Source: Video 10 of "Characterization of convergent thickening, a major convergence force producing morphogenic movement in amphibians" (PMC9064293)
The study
The authors culture pieces of Xenopus laevis gastrulae to learn which regions around the blastopore change shape on their own, and what forces they make. They compare the involuting marginal zone (IMZ), a ring of tissue that rolls inside, with the non-involuting marginal zone (NIMZ) above it, which stays outside.

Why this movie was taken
It isolates the two regions. Sandwich explants were made from the ventral half of embryos, which rarely forms dorsal tissue. IMZ and NIMZ were cut apart, and two pieces of the same kind were joined by their cut edges into a 'double' explant. A 45° mirror gives a side view of the lateral end; the dish floor is below. Two panels: one double IMZ and one double NIMZ; neither the frames nor the caption says which is which. Greyscale, no fluorescent marker described. Starts about 3 h after gastrulation onset; 5 min per frame, about 6 h; many file frames appear to be duplicates. Scale bar (white, right panel) 500 µm.

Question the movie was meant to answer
How does the side profile of each explant change over time, if at all, and do the two differ?

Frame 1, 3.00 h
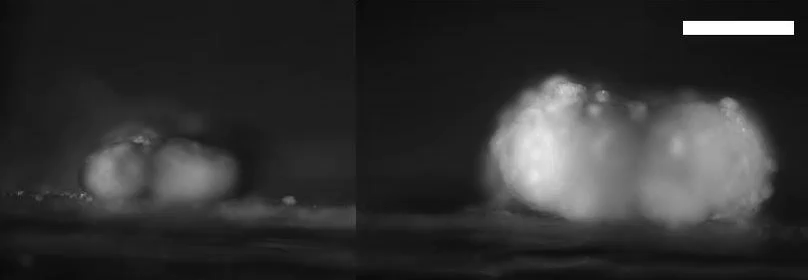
Each explant is a sandwich of ventral gastrula tissue, with a superficial epithelium covering deep mesenchymal cells. In the embryo, the IMZ is a thick, yolky, mostly mesodermal collar that rolls inside over the blastopore lip, while the NIMZ is a thinner ectodermal sheet that stays outside and spreads vegetally as its deep cells intercalate radially. Ventral tissue rarely forms notochord or somites, so the strong convergent extension of dorsal tissue should contribute little. Cutting the regions apart tests which profile changes each generates on its own: rounding and thickening, as cells rearrange to reduce exposed surface, or flattening and spreading, as cell layers thin.

At about 3 h after gastrulation onset, both explants still show two rounded lobes divided by a cleft, probably the two joined pieces, whose seam has not yet smoothed over. The right explant is roughly 1.3 mm across and 0.65 mm tall, with loosely attached cells on its upper surface, probably shed or damaged in cutting. The left is much smaller and lower, a little under half as tall if the scale is shared. The right's bulk and paleness suggest yolky IMZ, and the left's thinness suggests NIMZ, but this is only a guess. A single frame cannot show active shape change.

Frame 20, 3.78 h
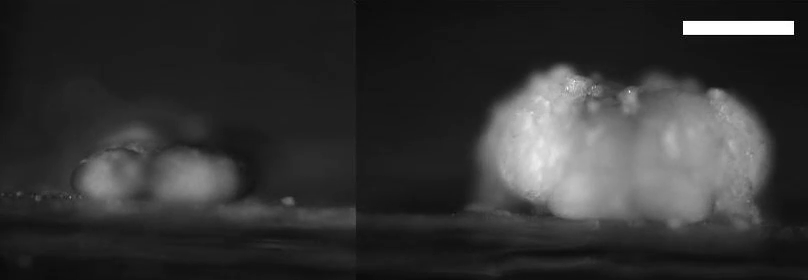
The two explants are starting to diverge. The right one is thickening: the crest of its near lobe rises by about 50 µm, or 7–8%, and a blurred hump emerges behind the far lobe, already more than 100 µm above where that skyline began. The base stays on the floor and the width hardly changes, so the end-on area grows by about a tenth. The groove between its lobes is fading, probably because the joined faces are healing together as cells adhere across the seam. Deep cells may be pulling inward to reduce exposed surface, thickening the tissue. This view looks along the mediolateral axis, so a larger profile could reflect shortening along that hidden axis (convergent thickening), though it can't be measured here.

The left explant does the opposite, though only modestly. Its lobes sink by roughly 20–40 µm as it widens by nearly a tenth, which fits radial intercalation thinning a sheet, but settling under its own weight could do the same. The changes are gradual in both and favour right = IMZ, left = NIMZ, still provisionally. Thin material appearing at the right explant's base could be shed cells or attachment to the dish.

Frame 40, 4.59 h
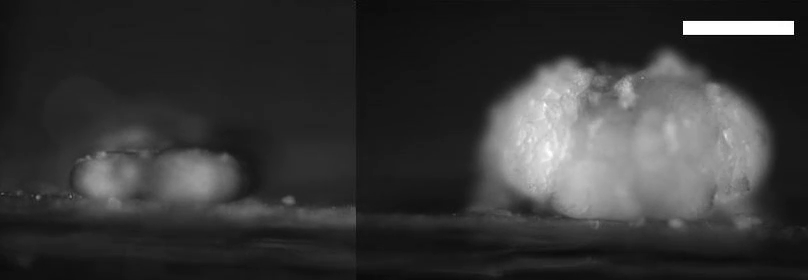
The right explant continues to thicken along the vertical axis, and not only at one point. The blurred hump over its far lobe sharpens into a peak and gains roughly another 100 µm, the saddle between the lobes fills by about 75 µm, and the near lobe rises about 30 µm. The base stays on the floor and overall width hardly changes while the end-on area grows by a further 7–9%, so this is not simple spreading or settling. Because peak and saddle are out of focus, they are probably tissue deeper along the mediolateral axis, rising as cells are drawn together. That fits convergent thickening; loose cells could form the peak's tip but explain the broader filling less well. The ragged material beneath one flank has largely cleared by about 4.2 h, suggesting loose cells rather than spreading attachment there.

The left explant barely widens or sinks further, but the notch between its lobes fills, giving an almost flat top, although a shaded groove still divides its end face. Adhesion across the join is probably beginning to merge the two pieces into one low sheet, which supports NIMZ on the left without proving continued thinning.

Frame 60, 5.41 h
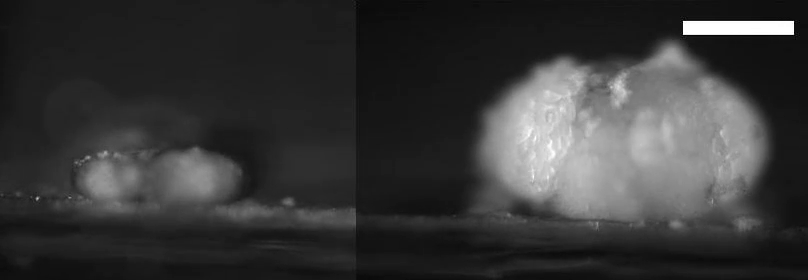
The right explant keeps thickening, but more slowly. The near lobe's crest, the base and the overall width barely change, while the blurred peak, the flank just beyond it and the saddle between the lobes all climb by about 40–50 µm, so the end-on area gains another 4–5%. The rise is therefore uneven but broader than one bump. The groove between the lobes smooths into an almost continuous face, suggesting that deep cells are adhering across the join and the two pieces now behave more like one mass. Both changes fit cohesive tissue rounding up while it converges along the hidden mediolateral axis. Loose or extruded cells at the peak's tip could add to its height, but would not readily fill the saddle as well.

The left explant holds its low profile, with no measurable spreading or thinning. Its lobe nearer the right explant becomes slightly domed and a shallow dip remains, so the merging into one flat sheet is incomplete. This plateau makes continuous active flattening less certain, though the contrast still favours IMZ on the right and NIMZ on the left.

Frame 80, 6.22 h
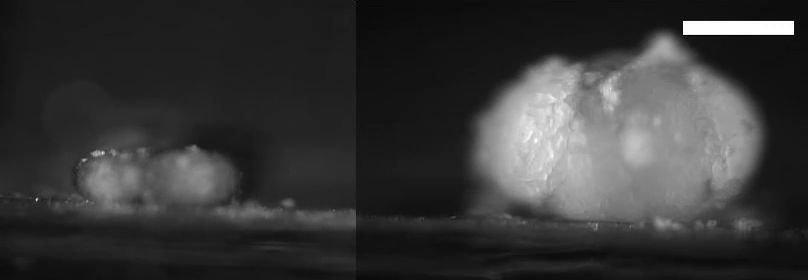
The right explant is now a compact, cohesive mass that still thickens slowly. Its blurred peak rises by about 30 µm and the broad saddle between the crests by as much or slightly more, while the near lobe's crest and the overall width hardly change, and the side-to-side groove is now almost gone. Deep cells probably hold the pieces together while remaining convergence acts along the hidden mediolateral axis; because the saddle rises too, a purely local bulge is a poorer explanation. The end-on area grows by only about 2%, so thickening is slowing. The whole mass also begins to tip toward the left explant, by only a couple of degrees. A pale clump slides down the tissue's face and reaches the floor by the end, so it was probably loose cells; its descent says nothing about internal cell flow.

The left explant stays low and spreads no further. The margin facing the right explant draws in late, by about 20 µm, as loose cells slide off it, while its height holds and both lobes look rounder with a cleft still between them. This suggests mild retraction or rounding plus some cell loss, rather than continued radial thinning. The early flattening may therefore have been partly settling, leaving left = NIMZ supported mainly by its persistently low profile.

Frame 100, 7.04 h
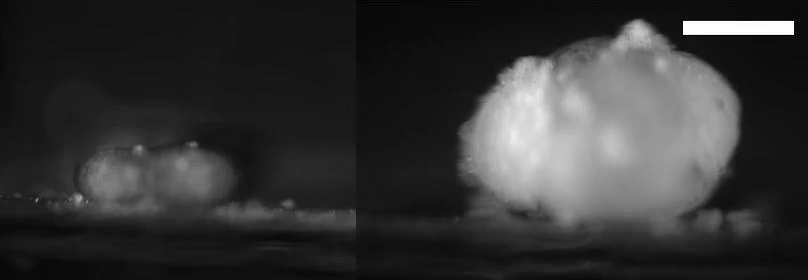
The right explant has not settled: it continues to deepen vertically and starts to narrow slightly, by about 3–4%. Its peak climbs about 65 µm and a smooth dome emerges between the two crests, while the far flank draws in by about 100 µm. The whole mass also tips toward the left explant by about 8°, so part of the new outline is rolling. Rolling cannot change the outline's own proportions, however, and its long axis shortens by about 4% as its short axis grows by about 8%, so the tissue is also rounding. A focus shift just after 6.8 h makes the face look suddenly smooth, but peak and flank still move afterward. A cohesive mass that rounds up while converging along the hidden mediolateral axis would do this, which keeps right = IMZ likely. The peak, now sharp, is a ragged cap of granular, probably loose cells riding on the tissue, so the smooth dome is the better evidence of thickening.

The left explant keeps its height and width while loose cells slide off its margin to the floor, and its cleft shallows a little. With little further change in profile, left = NIMZ remains plausible, without evidence of continuing active thinning.

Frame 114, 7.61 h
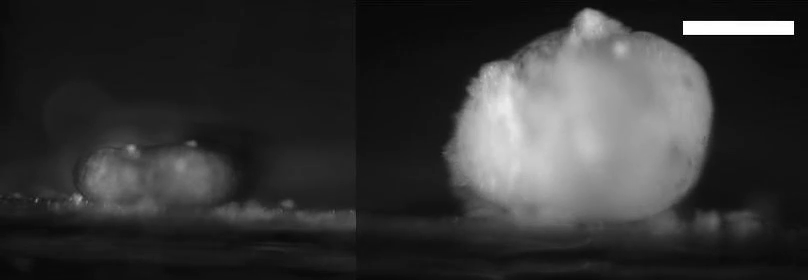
The right explant now rolls toward the left one as a cohesive body while it goes on rounding. Its cell cap, the pale spot below it and the dark marks on its far flank all move steadily up and across, keeping roughly the same spacing, while the ragged near shoulder sinks slightly. That is a rotation of about 10°, not cells flowing over one another. A mass that rounds up while poorly attached to the floor would tip easily as its contact and balance change, though the cause isn't visible.

Rolling contributes to the cap's extra 50 µm of height and the far shoulder's rise, but it is not the whole change. Overall width falls by about 4%, and the profile's long axis shortens by about 4% while its short axis lengthens by about 8%. Turning an oval body in the plane of view would leave both axes unchanged, so the tissue itself is becoming rounder. Its end-on area also grows by about 3%, which fits a little further mediolateral convergence.

The left explant barely changes, keeping its low, cleft profile. The contrast still suggests right = IMZ and left = NIMZ.

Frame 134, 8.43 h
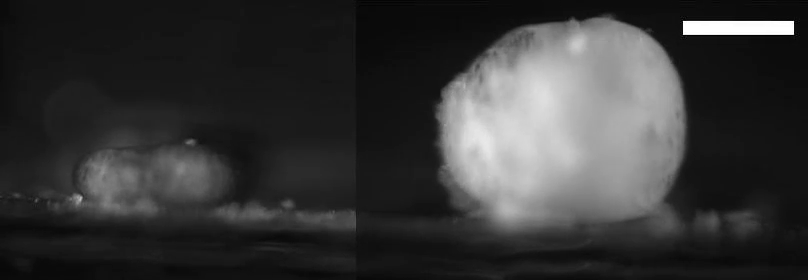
The right explant sheds its cell cap while it keeps rolling and becomes rounder. The cap is still on top at 7.90 h, slides onto the near shoulder at 7.94 h, and is gone from the top by 8.02 h, when a pale clump appears at the base of the near flank, probably the same cells fallen. The cap was thus loosely attached, yet losing it lowers the explant by only about 65 µm and leaves a broad, smooth dome: most of the explant's height is cohesive tissue.

The dome's crest rises by about 55 µm and the profile narrows by 6–7%, from roughly 1.2 to 1.1 mm, approaching a circle. Landmarks on the tissue turn together by another 13° or so, with the far flank drawing in, so rotation still contributes. Rounding is what a cohesive tissue that minimises exposed surface would do. The end-on area no longer grows, so there is no sign of much further shortening along the hidden axis.

The left explant loses a loose cell or clump, which slides down the lobe farther from the right explant by 7.90 h, but otherwise keeps its low, cleft profile. The assignment right = IMZ, left = NIMZ remains favoured, now by the smooth tissue rather than the cap.

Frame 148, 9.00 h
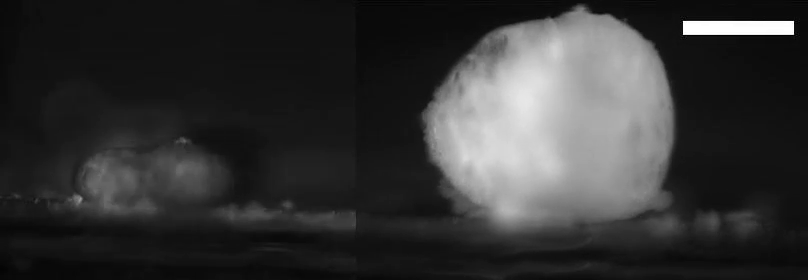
The right explant rolls farther toward the left one as a single cohesive body, with little added rounding. Both flanks shift that way by about 50–65 µm, surface marks turn together by about 6°, and the rough band on the near flank swings down into a blunt corner. Width stays near 1.1 mm, so the narrowing seen last time has stopped, and the end-on area is nearly steady. The smooth crest rises roughly 30 µm, beneath a small knob of cells carried up from the far shoulder.

Since 3 h, this explant has grown from about 0.65 to 0.95 mm tall while its width fell only from 1.3 to 1.1 mm, and its end-on area has increased by more than a third, mostly before 6.2 h. Rolling in the plane of view cannot enlarge that area. Unless the explant also tilted, roughly constant volume implies it shortened by about a quarter along the hidden mediolateral axis. That is convergent thickening; in the ventral IMZ it is thought to work by unpolarised cell motility that maximises high-affinity contacts and minimises tissue surface (PMC5896886), though no cells are seen doing so here.

The left explant keeps its low, cleft profile, so right = IMZ and left = NIMZ remains the better guess, though unconfirmed.

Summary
Each explant is two like pieces of ventral marginal zone, epithelium over deep cells, so it shows what shape change that tissue makes alone. The right explant rounds up and thickens. From 3.00 to 4.59 h it deepens fastest as the cleft between its pieces fills, and by 6.22 h it is one cohesive mass. It tips toward the left explant slowly from about 5.4 h and faster after 6.8 h, turning by about 40° in all, sheds a loose cell cap by 8.02 h, and ends near-circular. Its height grows from about 0.65 to 0.95 mm, its width falls from about 1.3 to 1.1 mm, and its end-on area grows by more than a third, mostly before 6.22 h. The larger profile suggests shortening along the hidden mediolateral axis, as expected of convergent thickening. Deep cells maximising mutual contact and minimising tissue surface could drive this (PMC5896886), but no cells are resolved doing so. The left explant flattens and widens slightly by 4.59 h, narrows again by 6.22 h, then stays low, its cleft only partly filled.

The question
The profiles differ clearly. The right explant thickens and rounds (compare 3.00, 6.22 and 9.00 h), while the left ends about as low and wide as it began, roughly 0.3 by 0.7 mm if the scale is shared. Identity is inferred: right is probably IMZ, since thickening suits a tissue that converges around the blastopore, and left is probably NIMZ. The study's top-view movie (Video 9, captioned double NIMZ then double IMZ) supports this if its panels follow that order: the paler explant shortens from about 1.8 to 1.1 mm by 3 h and to about 0.9 mm by 9 h, becoming a ball, while the darker one shortens by only about a tenth and keeps its notch. The movie therefore answers partly: whether profiles change and differ is clear, but which tissue is which, and the cause, are not. Rolling and loose cells affect the height, but not the growth in area or the shift from oval to near-circular, and the cap adds only about 65 µm. Mediolateral shortening is not seen directly here, and the left shows no sustained thinning.

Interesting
1. The right explant's pieces merge by about 6.22 h, while the left's cleft shallows slowly until about 7 h and then persists to 9.00 h. This could mean stronger deep-cell cohesion in the right tissue, or simply poorer joining or an epithelial barrier on the left. The difference is clear; the cause is uncertain. Test: label the halves differently, section the seam, measure tissue surface tension and perturb C-cadherin.

2. The right explant rolls as a unit, faster from about 6.8 h. Rounding may reduce stable floor contact until uneven thickening tips it; the cap falls only after rolling is under way, so its loss did not start it. The rolling is fairly certain, the explanation speculative. Test: repeat on non-adhesive and fibronectin-coated floors, imaging from two directions to separate rotation from thickening.

3. The left explant flattens early, then partly rebounds. Settling followed by elastic or contractile recovery could explain this, as could brief radial intercalation; cells lost from its margin add to the later narrowing. Confidence is low because the changes are only tens of micrometres. Test: replicate explants with labelled deep cells, with and without myosin inhibition.

